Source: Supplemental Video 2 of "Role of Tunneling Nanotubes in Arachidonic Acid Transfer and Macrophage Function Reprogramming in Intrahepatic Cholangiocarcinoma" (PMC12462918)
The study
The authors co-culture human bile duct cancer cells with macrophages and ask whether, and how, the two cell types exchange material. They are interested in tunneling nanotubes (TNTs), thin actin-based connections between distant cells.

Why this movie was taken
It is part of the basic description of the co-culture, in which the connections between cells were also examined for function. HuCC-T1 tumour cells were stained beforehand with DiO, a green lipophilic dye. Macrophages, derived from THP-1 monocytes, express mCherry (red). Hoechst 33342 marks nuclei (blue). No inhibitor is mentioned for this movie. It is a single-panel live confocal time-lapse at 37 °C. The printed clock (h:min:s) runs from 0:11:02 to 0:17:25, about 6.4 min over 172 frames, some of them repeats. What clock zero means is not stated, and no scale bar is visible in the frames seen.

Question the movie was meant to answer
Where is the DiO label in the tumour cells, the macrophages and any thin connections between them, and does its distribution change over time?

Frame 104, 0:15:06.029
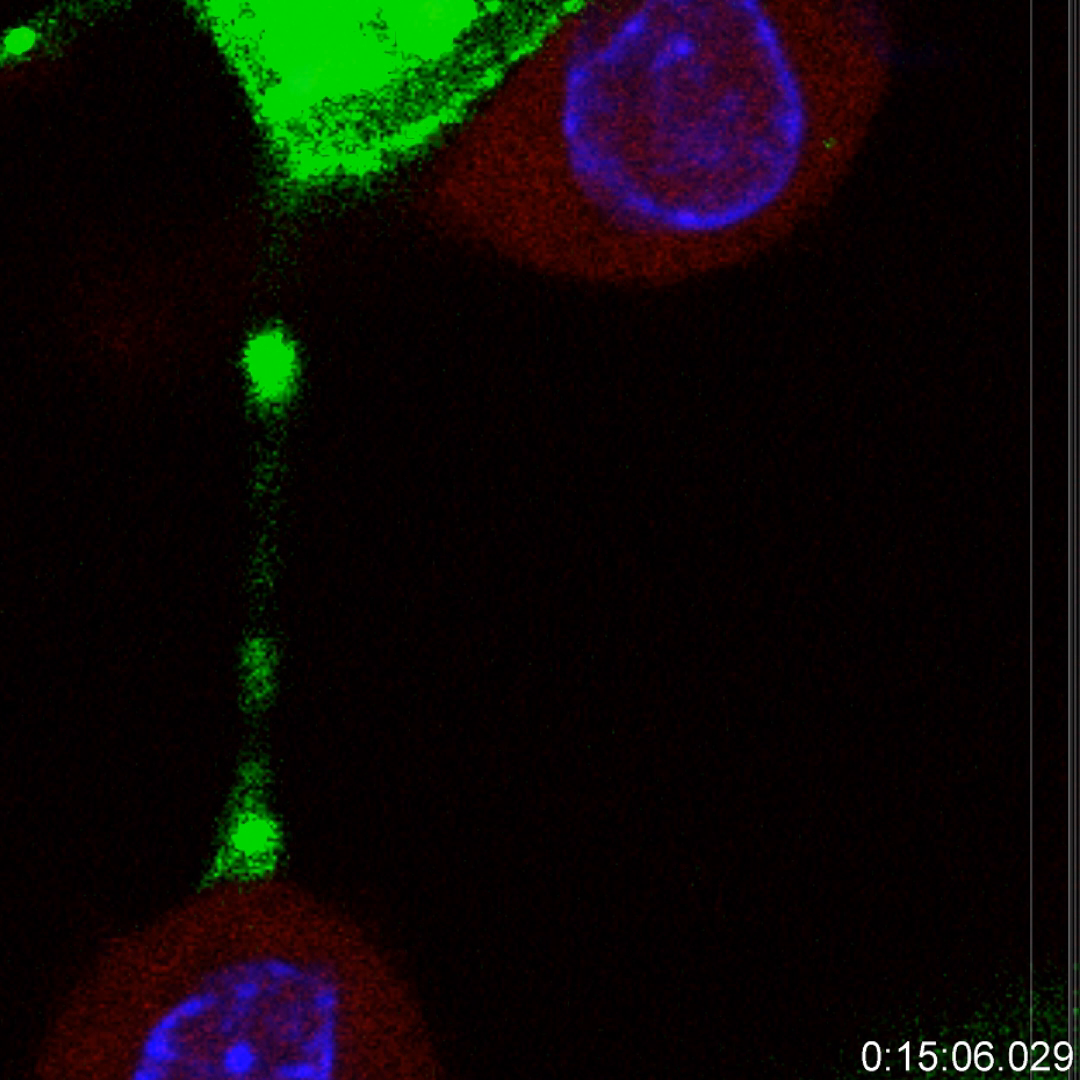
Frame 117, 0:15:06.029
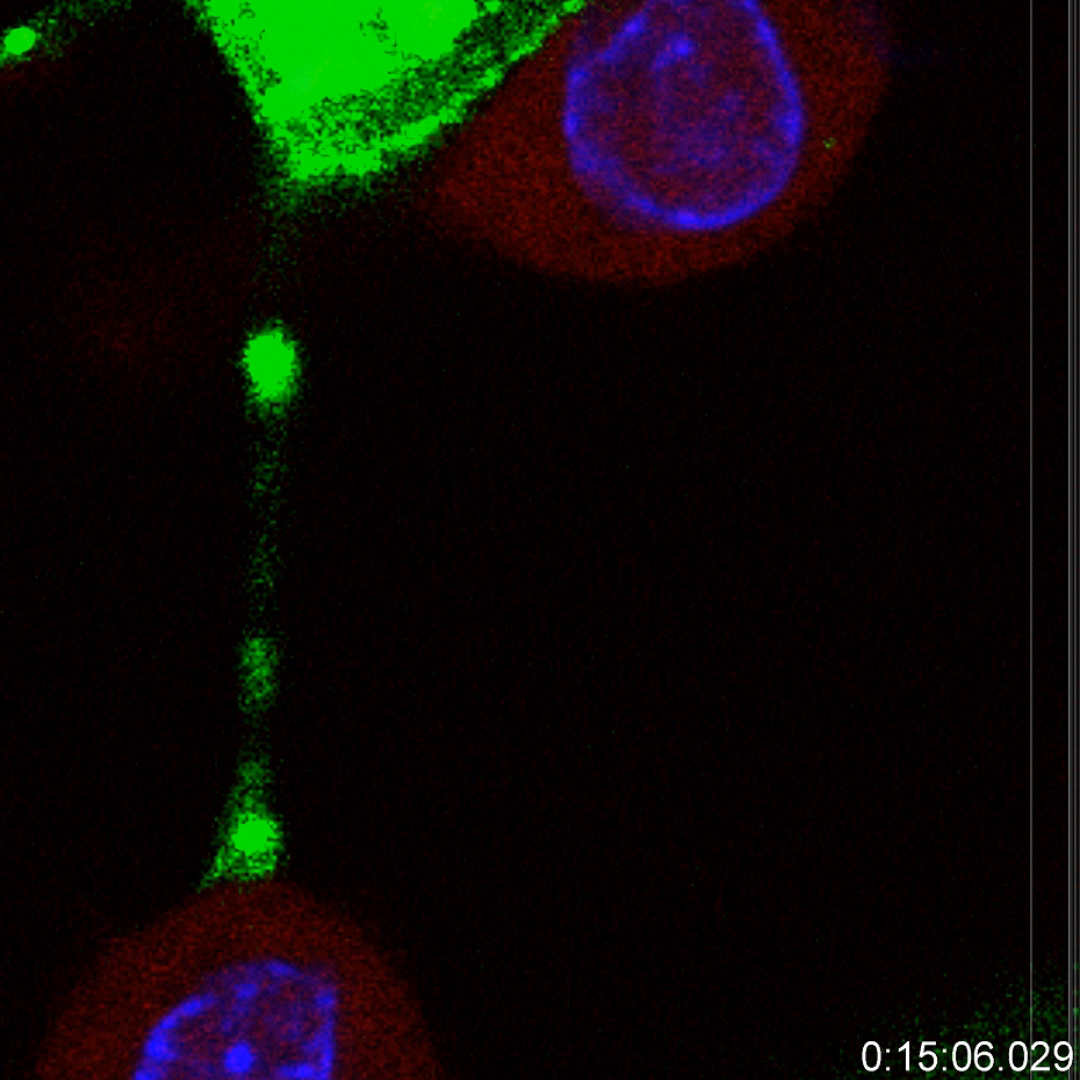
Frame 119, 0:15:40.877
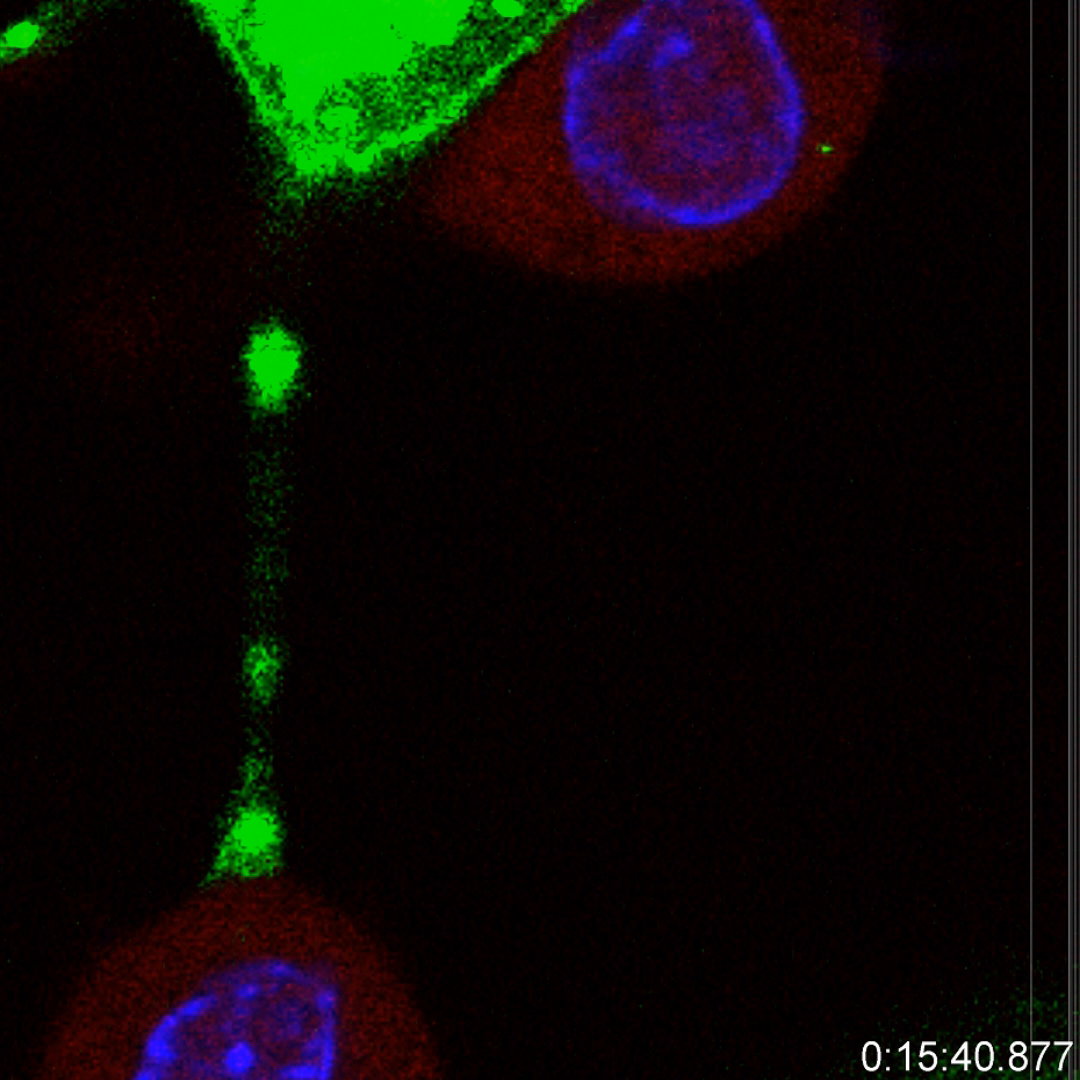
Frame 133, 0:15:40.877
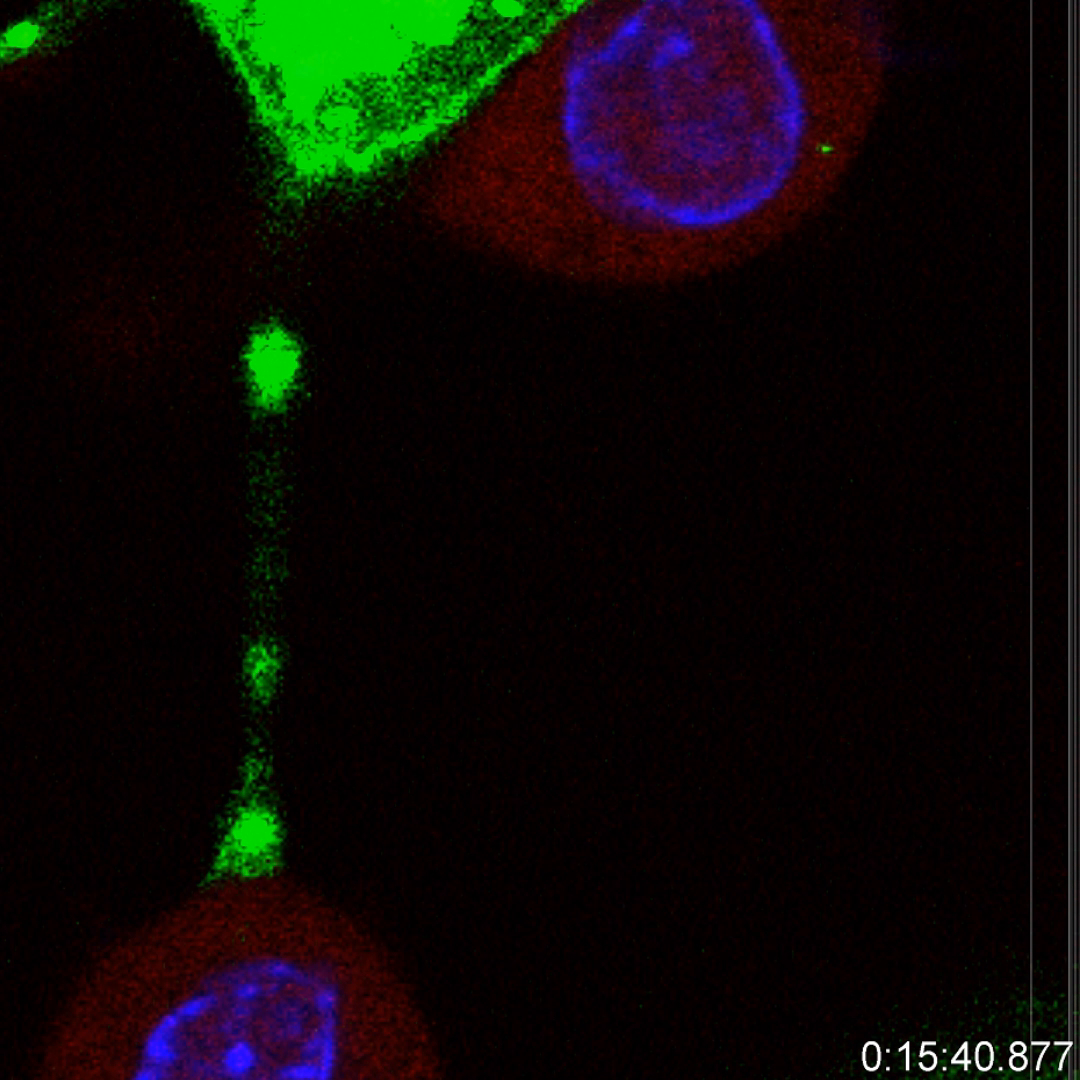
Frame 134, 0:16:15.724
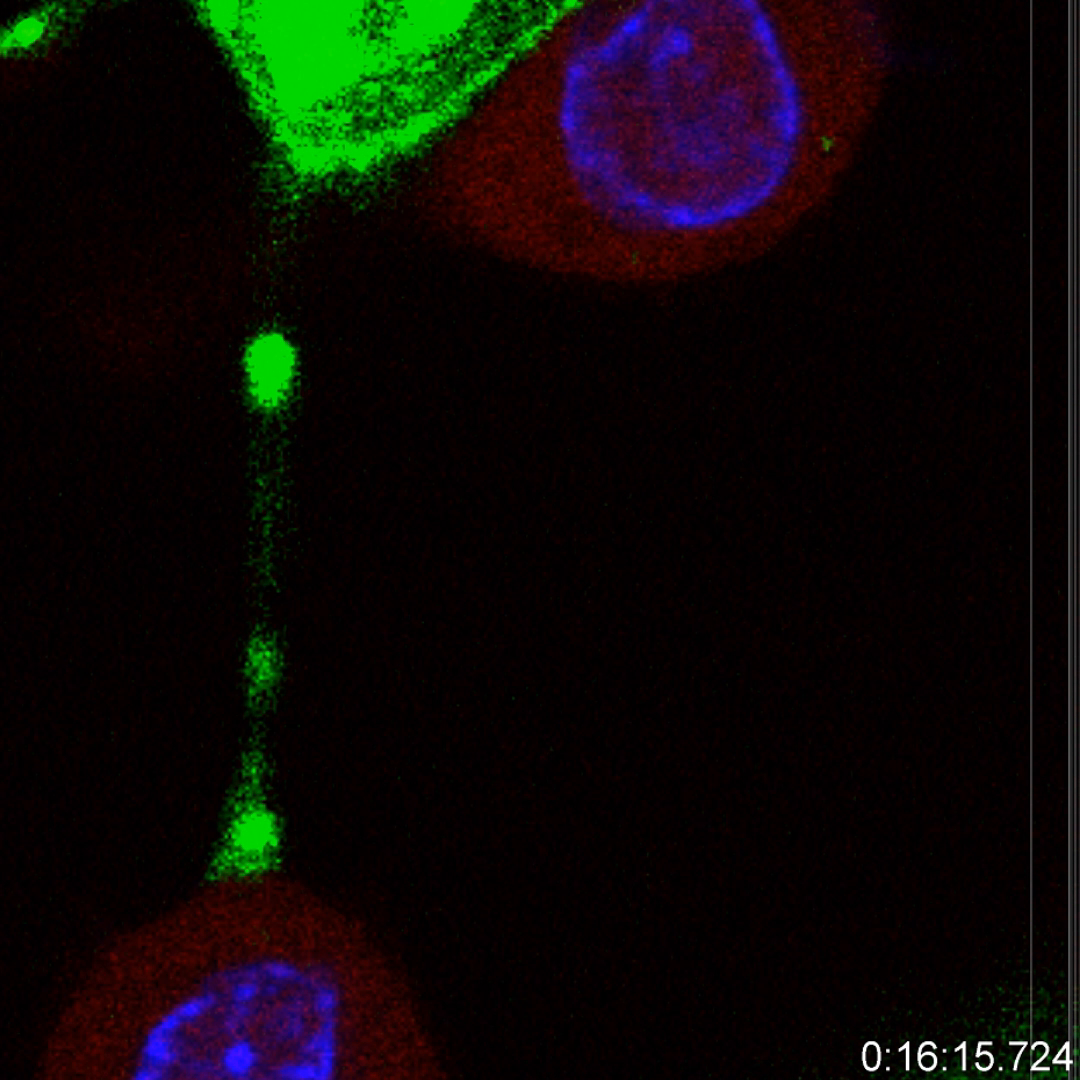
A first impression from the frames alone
A DiO-labelled speck becomes clear in the distant macrophage beneath the foot, after faint precursors in the same area. Frames: no DiO stands out here through 0:14:31. Barely detectable spots follow from 0:15:06, then a clearly brighter, elongated speck at 0:17:25, on the line of the process. In the same last interval the compact core of the foot becomes ragged. Inference: this is the only place where tumour membrane may have entered the remote partner, as a discrete packet without a labelled rim. That fits nibbling or endocytosis of a closed tip better than free lipid mixing. The crossing itself is not seen.

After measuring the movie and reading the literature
Dye speck under a nanotube's foot, already published
In one macrophage, at one time point of twelve, a green dye speck becomes bright just beneath the end of a tumour-cell process; the authors already arrow it in Figure 3I, and because similar specks come and go in the neighbouring macrophage, one focal plane cannot show how or when the dye got in.

What could not be tested comes first. There is no z-stack at the decisive time, no macrophage membrane or endosome marker, no unconnected macrophage and no inhibitor with this dye. How and when dye entered is therefore unknown. What follows concerns one event in one macrophage.

The speck is real. The 172 frames hold 12 acquisitions, about 35 s apart. The far macrophage's cytoplasm shows nothing in 7 of 12, weak spots in nearly one place in 4 (6.4 to 9.5 grey levels), and a bright, elongated, unsaturated speck in 1 (55.8). The only other detection in that cell is 5.4. The first reader saw this correctly.

The inference that it is a packet of tumour membrane taken up at the foot is not established. Specks are not special to the foot: the upper macrophage, lying against the tumour cell with no process seen landing on it, has a lasting speck in 11 of 12 acquisitions and further ones of at least 10 in 5 of 12, against 1 of 12 in the far macrophage. That partly meets the reader's own refutation, though this neighbour touches the tumour cell and is not an unconnected control. The foot does shrink and become ragged, and its last step is the largest, but the decline begins at the first acquisition, and saturation prevents matching loss to gain. A crossing is seen in none.

My own preference, a compartment already there that moved into the optical section, is also weak. The focal plane did not jump at the last step: the far nucleus correlates at 0.992 with unchanged sharpness. Only movement of the object itself remains, as with the neighbour's speck, which vanishes and returns. The published z-stack shows no speck in this cell, at an unknown time.

The authors' reading, cargo moving through the tube, meets stationary beads: none of three travels towards the macrophage, while the published arrowheads step over beads and blank stretches. Dim or fast cargo remains possible.

Of three other movies, Video 3, with a different lipid dye, shows a similar late speck beside a foot; Video 1 shows none by eye; Video 4 cannot test it.

The finding is not new. Figure 3I arrows this speck at 0:17:25 and the text calls it DiO transfer through TNTs. Lipophilic dye exchange between cancer cells and THP-1 macrophages is known (PMC11762852), and so is engulfment of blebs on protrusions (PMC12491826). Only the measurements are added.

Judgement (inference): pre-existing moving compartment 50%, uptake at the foot 30%, open tube 12%, debris, vesicle or autofluorescence 8%. Rapid z-stacks with a macrophage membrane marker would decide.

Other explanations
1) Fresh uptake at the foot by nibbling or endocytosis of a closed tip, about 30%. FOR: alignment, discrete packet, shrinking foot, no labelled rim seen, no focal-plane jump, Video 3. AGAINST: crossing seen in 0 of 12 acquisitions; foot decline starts well before the speck; foot saturated, so dye cannot be balanced; specks at least as frequent in the other macrophage, where no process is seen. A missing rim does not exclude weak lipid mixing at this display range.
2) Cargo through an open tube, the authors' reading, about 12%. FOR: same alignment; faint or fast cargo would be missed. AGAINST: 0 of 3 clear beads travel down to the cell: upper bead y 368 to 354, middle 655 to 653, foot 854 to 817, all slightly towards the tumour cell; published arrows step over stationary beads or blank stretches.
3) Surface debris, a released vesicle, or autofluorescence, about 8%. Not tested: no undyed macrophage movie.
4) Noise or codec error: excluded for the bright speck (55.8 against at most 5.4 elsewhere in that cytoplasm), not for each single faint precursor.

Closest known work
Nearest: PMC12462918 (opened; source), same movie and same speck, read as TNT transfer. Left as new: only the measurements (four faint precursors, stationary beads, specks in the neighbour), no new biology. PMC11762852 (opened): live DiD-labelled PC-3 cells with DiO-labelled THP-1 macrophages, bidirectional lipophilic-dye exchange with TNTs and vesicles; differs in tumour and in having two dyes; a single packet under a foot is not described in the passages read. PMC12491826 (opened): zebrafish macrophages engulf blebs and drag filaments, vesicles found inside the macrophage; a precedent for uptake of a bulbous end, in different cells. PMC8850298 (search opening only): trogocytosis review. PMC5699187 (search opening only): lipophilic dyes can confound vesicle-uptake studies.

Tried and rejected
Noise as the cause of the bright speck: rejected. A jump of the focal plane at the last step: tested and not found; this goes against the simplest form of my preferred reading, which I narrowed to movement of the object and lowered from 60% to 50%. The earlier argument that changing saturation in the tumour cell shows a plane shift is withdrawn: it does not separate cell movement from focus. First search picked up nuclear bleed-through and had inflated off-cell scores; replaced by a nucleus-excluded absolute threshold, which finds the visible persistent speck in 11 of 12 acquisitions. Foot-to-speck dye balance: unusable, foot saturated. Travelling bead feeding the speck: none found. Automatic tracking in Video 3 before acquisition 8 was dominated by noise (maxima 37-64), so that repeat rests on images plus the last two values, 89 and 141, against 74 and 66 elsewhere in that cell; the first of these is only slightly above background.

